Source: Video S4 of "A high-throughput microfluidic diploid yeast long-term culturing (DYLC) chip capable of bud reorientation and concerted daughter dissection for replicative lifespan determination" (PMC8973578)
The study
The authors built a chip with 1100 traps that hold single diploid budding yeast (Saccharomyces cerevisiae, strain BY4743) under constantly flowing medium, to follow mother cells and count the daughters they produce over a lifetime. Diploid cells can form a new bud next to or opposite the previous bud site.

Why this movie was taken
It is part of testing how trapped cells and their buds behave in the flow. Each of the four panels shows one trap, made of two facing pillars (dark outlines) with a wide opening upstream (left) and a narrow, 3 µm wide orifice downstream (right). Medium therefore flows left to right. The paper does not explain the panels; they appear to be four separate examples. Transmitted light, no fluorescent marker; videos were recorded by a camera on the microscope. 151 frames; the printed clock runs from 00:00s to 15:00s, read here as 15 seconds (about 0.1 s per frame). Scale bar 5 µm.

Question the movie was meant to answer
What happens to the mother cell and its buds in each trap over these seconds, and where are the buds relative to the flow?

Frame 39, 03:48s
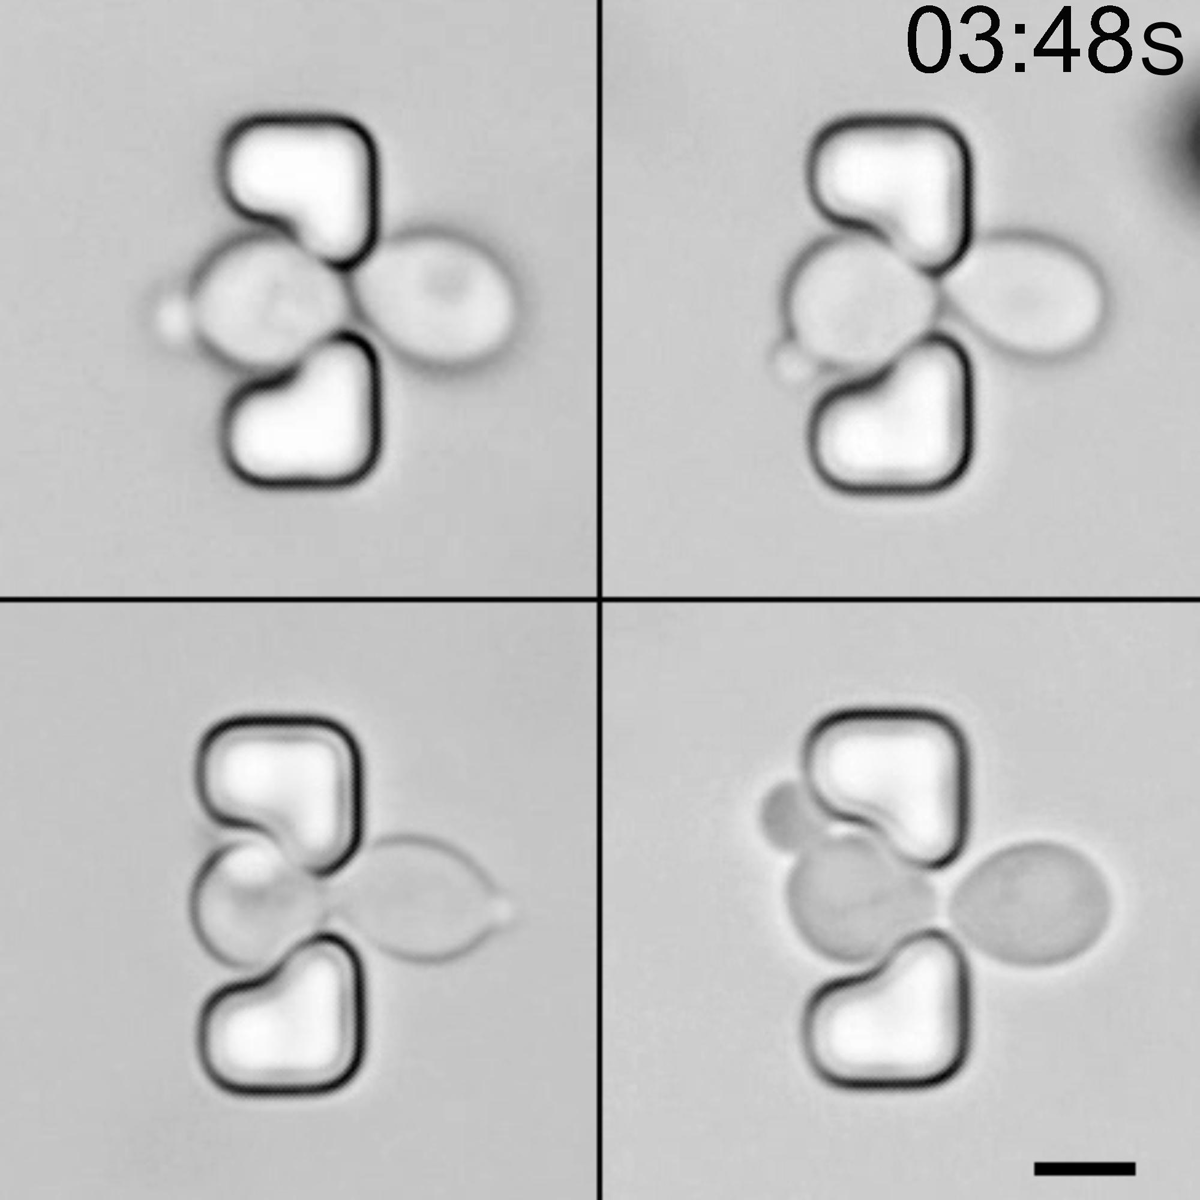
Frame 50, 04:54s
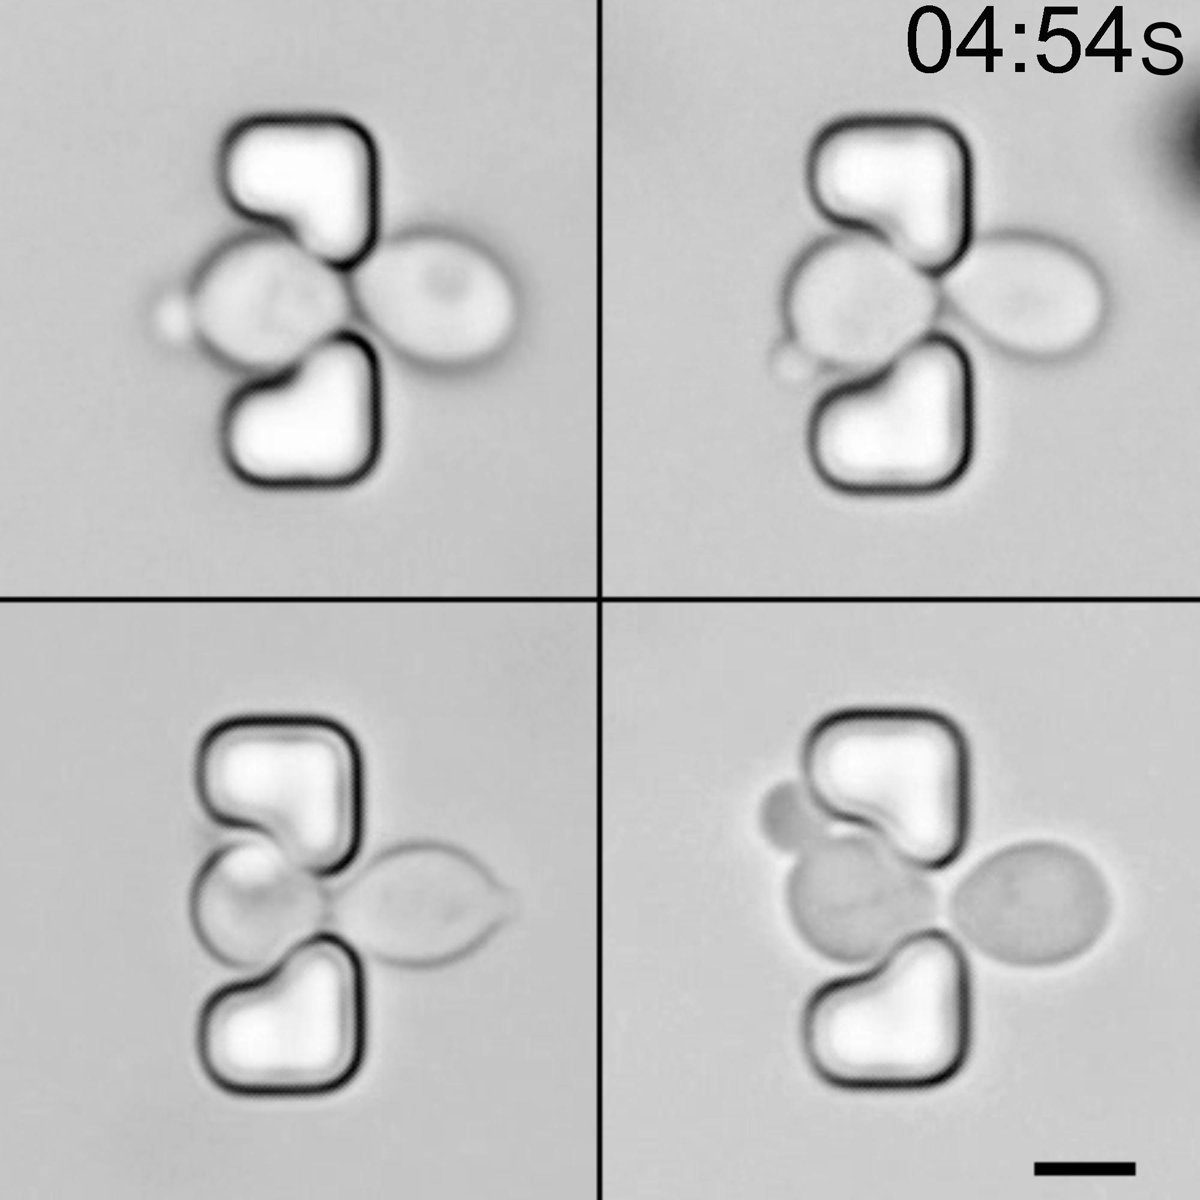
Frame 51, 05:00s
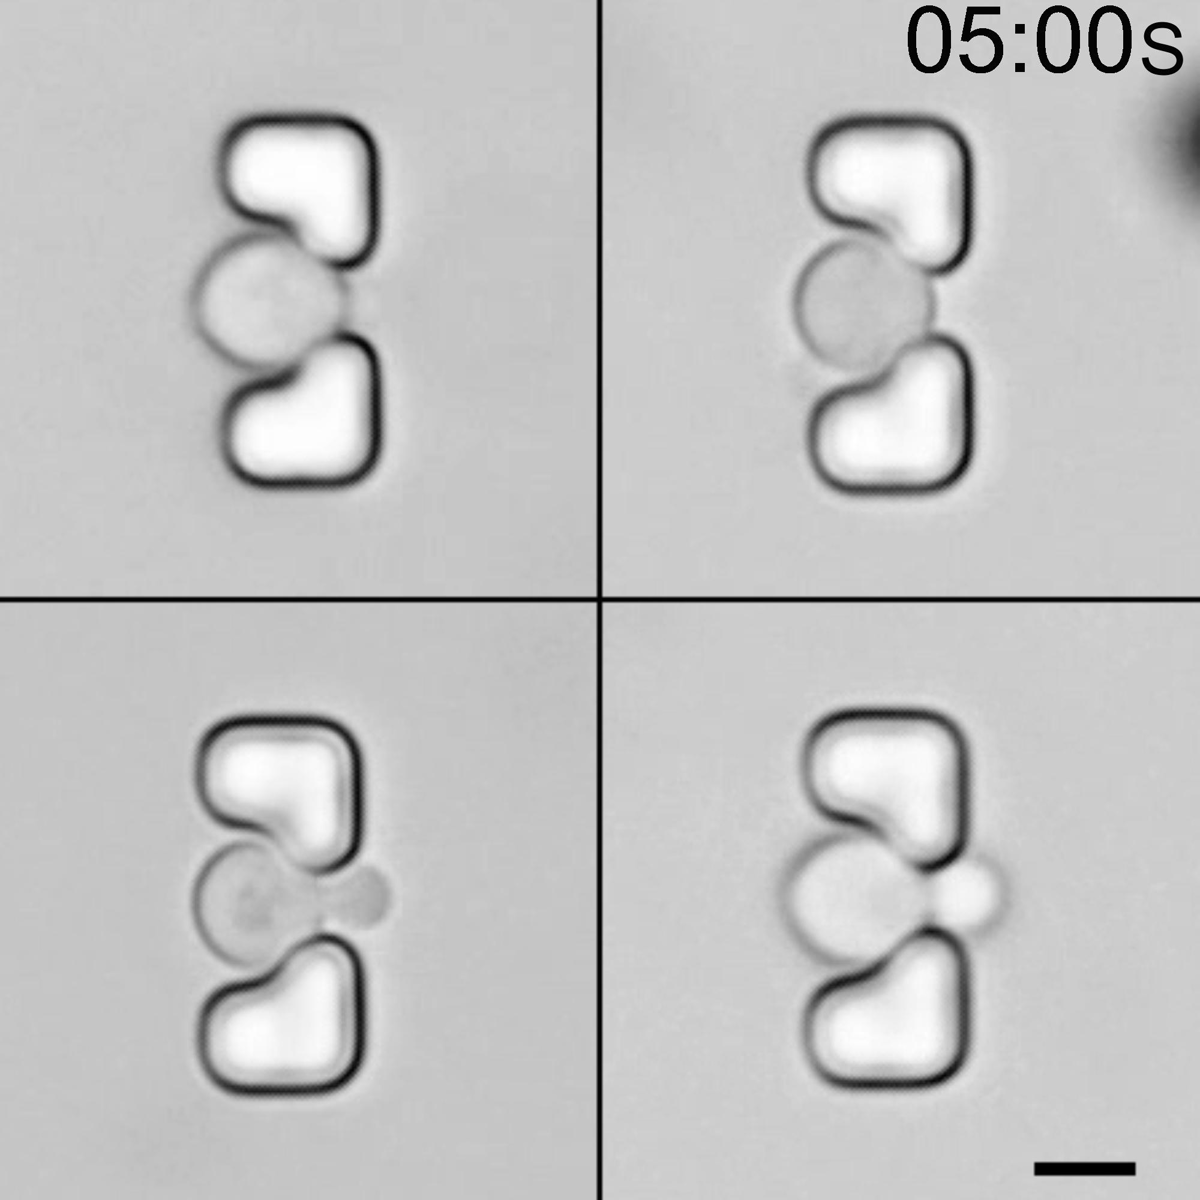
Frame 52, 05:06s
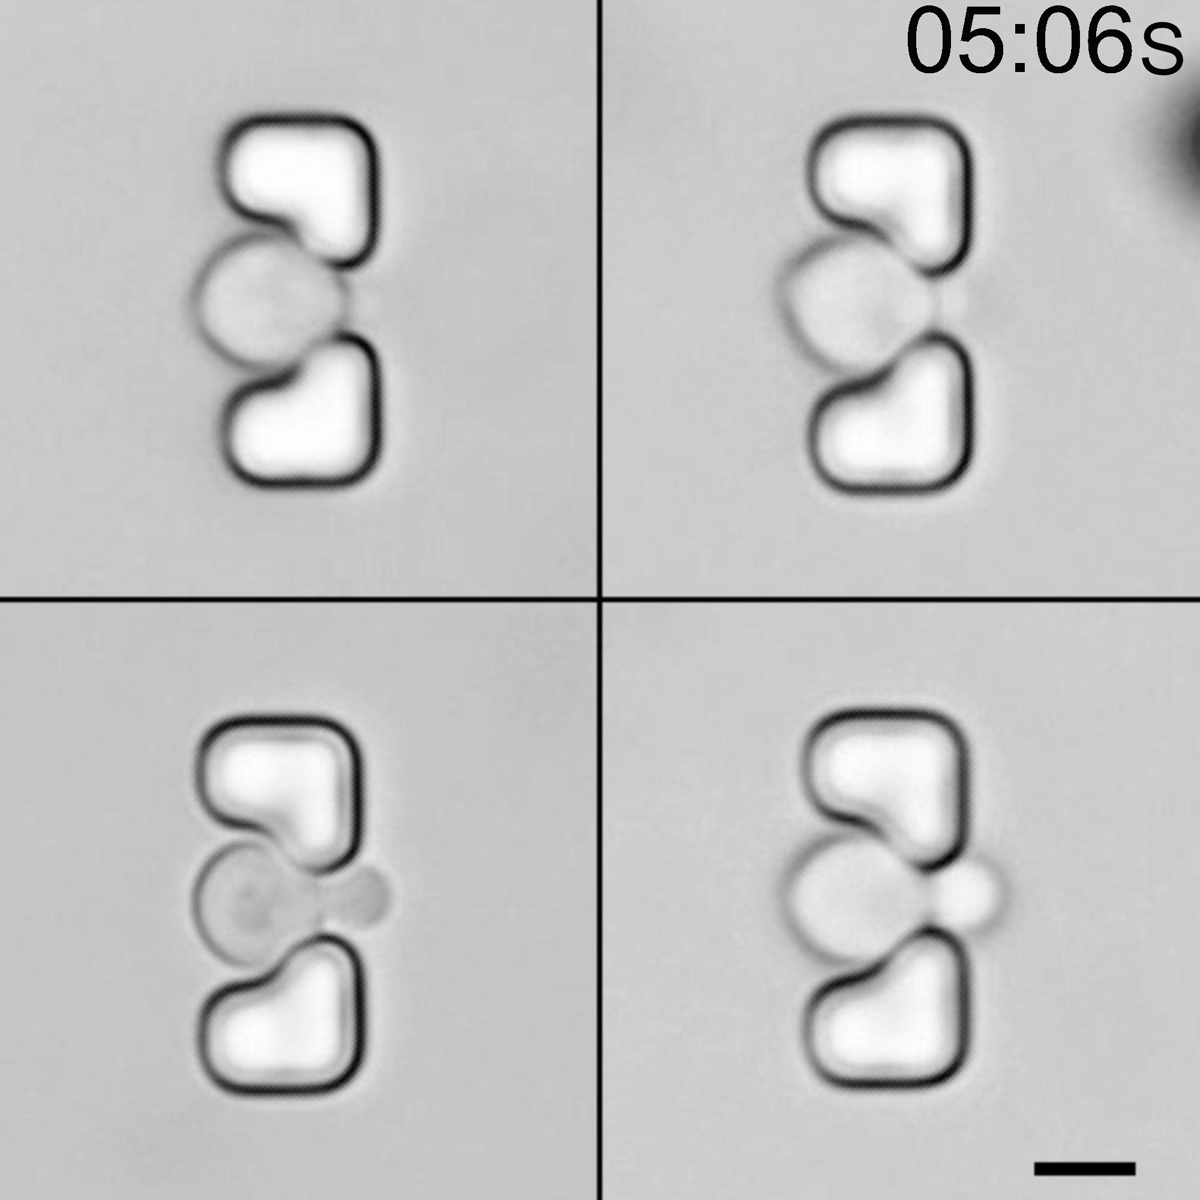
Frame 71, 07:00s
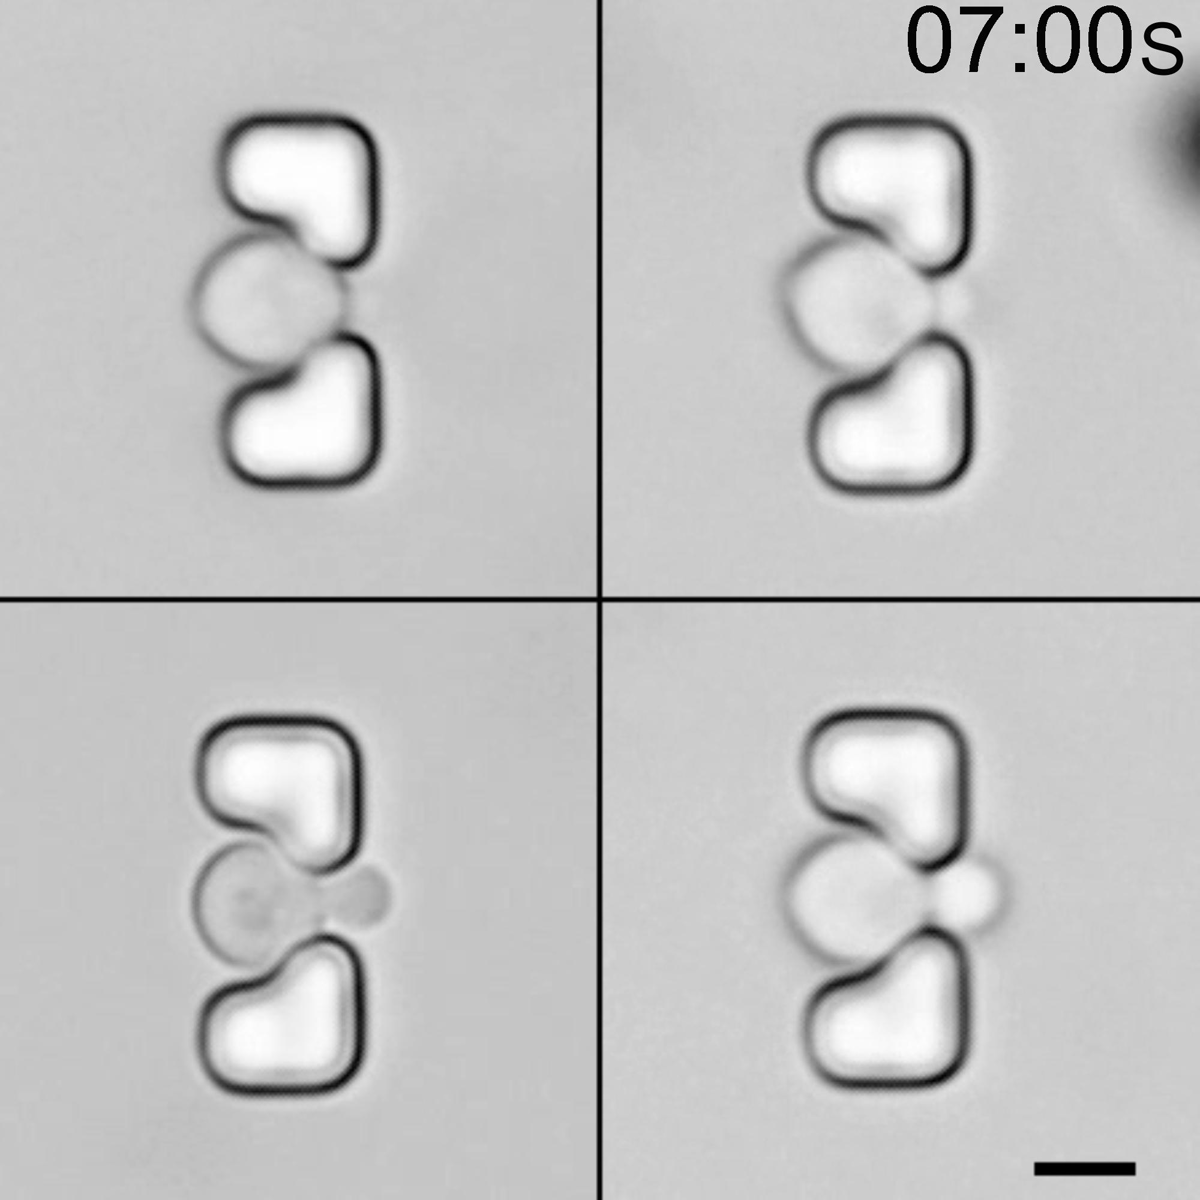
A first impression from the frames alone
Losing the large downstream daughter is followed within about 0.1 to 0.2 s by the mother turning so that her new bud points downstream. Up to 04:54 each mother has a large daughter downstream and a small bud upstream or over her. At 05:00 all four daughters are gone, and at least the two lower traps show a bud of matching size through the orifice. At 05:06 the upper-right trap follows. Growth cannot move a bud to the opposite side that fast, so passive rotation by flow is the likely cause. If so, the trap resets bud orientation every cycle whichever pole the diploid uses, and later daughters are always exposed to removal. Known part: similar turning is reported in another trap chip, as cited in the notes. Inference: the daughter blocks the turn. The panels appear to be aligned at the release, because four chance releases in one frame are implausible.

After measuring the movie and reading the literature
Freed yeast mothers flip their new bud downstream
When the flow pulls a finished daughter off a trapped yeast mother, the mother flips within about a tenth to a fifth of a second so that her next bud points downstream; the movie was made to show this, and another movie of the same paper shows that the flip often fails.

A trapped diploid yeast mother holds a nearly finished daughter through the downstream slit while her next bud forms upstream or above her. The first reader noticed that when the daughter goes, the mother seems to turn at once, bringing the new bud into the slit. This cannot be tested for cause here: there is no flow-off control, no label on the mother's poles and no faster film.

What is seen: at frame 51 all four of four daughters are gone and the upstream bud signals have vanished. A bud is then plainly in the slit in two of four traps, and in a third one frame later. That third mother, upper right, is caught in between: round, dark and in another focal plane at frame 51, settled at 52. The fourth, upper left, stays tentative, because its bud is faint and sways, and slit brightness alone does not prove a bud in either upper trap. Bud size matches roughly in the lower right but could not be matched in the lower left.

Is it an edit? Pillars do not move across the jump, and each panel's own 12-frame compression rhythm runs unbroken through it, once one duplicated frame is allowed for. The differing rhythms show four clips lined up at the release. The lower-right bud does not grow over the 100 frames that follow, so the clock means seconds.

One detail: the lower-left daughter changes pose 0.2 s before she is lost, while her mother does not move. This single case fits the idea that the daughter blocks the turn. Flow as the driver is an inference, supported by the paper's force simulation; elastic recoil could help.

The wider claim, that the trap resets orientation every cycle, fails. In the lifespan movie, two of seven such buds end up downstream (3rd, 5th) and five stay upstream and grow there (6th, 8th, 12th, 18th, 22nd). The paper reports 81% success in 8 µm traps and 65% in 7 µm traps over the first six generations, and its sentence on 25 successful generations is more generous than its movie.

The finding is the stated purpose of the movie. Legend, text, Fig. 1D, Fig. 4 and Fig. S1 report and explain it, and the same group showed it in 2021 in another device. What remains is a duration of one to two frames and a count of failures in one cell. It is real and ordinary.

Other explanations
1. Edited clips or different cell at frame 51: about 2%. Pillars fixed, keyframe phase unbroken, UR intermediate frame. A cut of exactly 12n frames in each panel is not strictly excluded.
2. Active movement or growth on the other side: under 1%; too fast, and the upstream bud goes at the same moment.
3. The old small bud was washed away and the downstream object is another bud hidden behind the daughter: about 3% for LL and LR (a 2.5-2.7 µm bud would have to be hidden; none is visible before), up to 15% for UL, where the later object is faint.
4. Elastic recoil as the daughter snaps off starts the turn and drag completes it: about 10%; not separable at 0.1 s.
5. Four releases by chance in one frame: rejected; the keyframe phases differ between panels, so they are separate clips aligned at release.

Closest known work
Nearest: PMC8973578 itself (opened): same movie, result and mechanism. PMC8579017 (opened; same group, 2021): newborn buds rotated into the narrow orifice after removal of mature progeny (Fig. 3B), credited to drag and channel height; other trap, 10-min images. PMC11657196 (opened; 2024): cites Wang 2022 for reorientation in diploids and scores about 70% downstream-budding cells; no sub-second turn. Left as new: only the measured one-to-two-frame duration and the 2-of-7 count in Video S5. PMC4065030 and PMC7822021 seen as search abstracts only.

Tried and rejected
Splice or dropped frames at 50/51: none found; one duplicate frame each in UR and LR. Apparent 0.9 px pillar shift in UR frame 51 came from a window including the cell; gone in a check. Misplaced windows in checks dropped. Orifice brightness as proof of a bud in UL and UR: rejected as not specific. Minutes rather than seconds: rejected. Turning every cycle: rejected by Video S5.

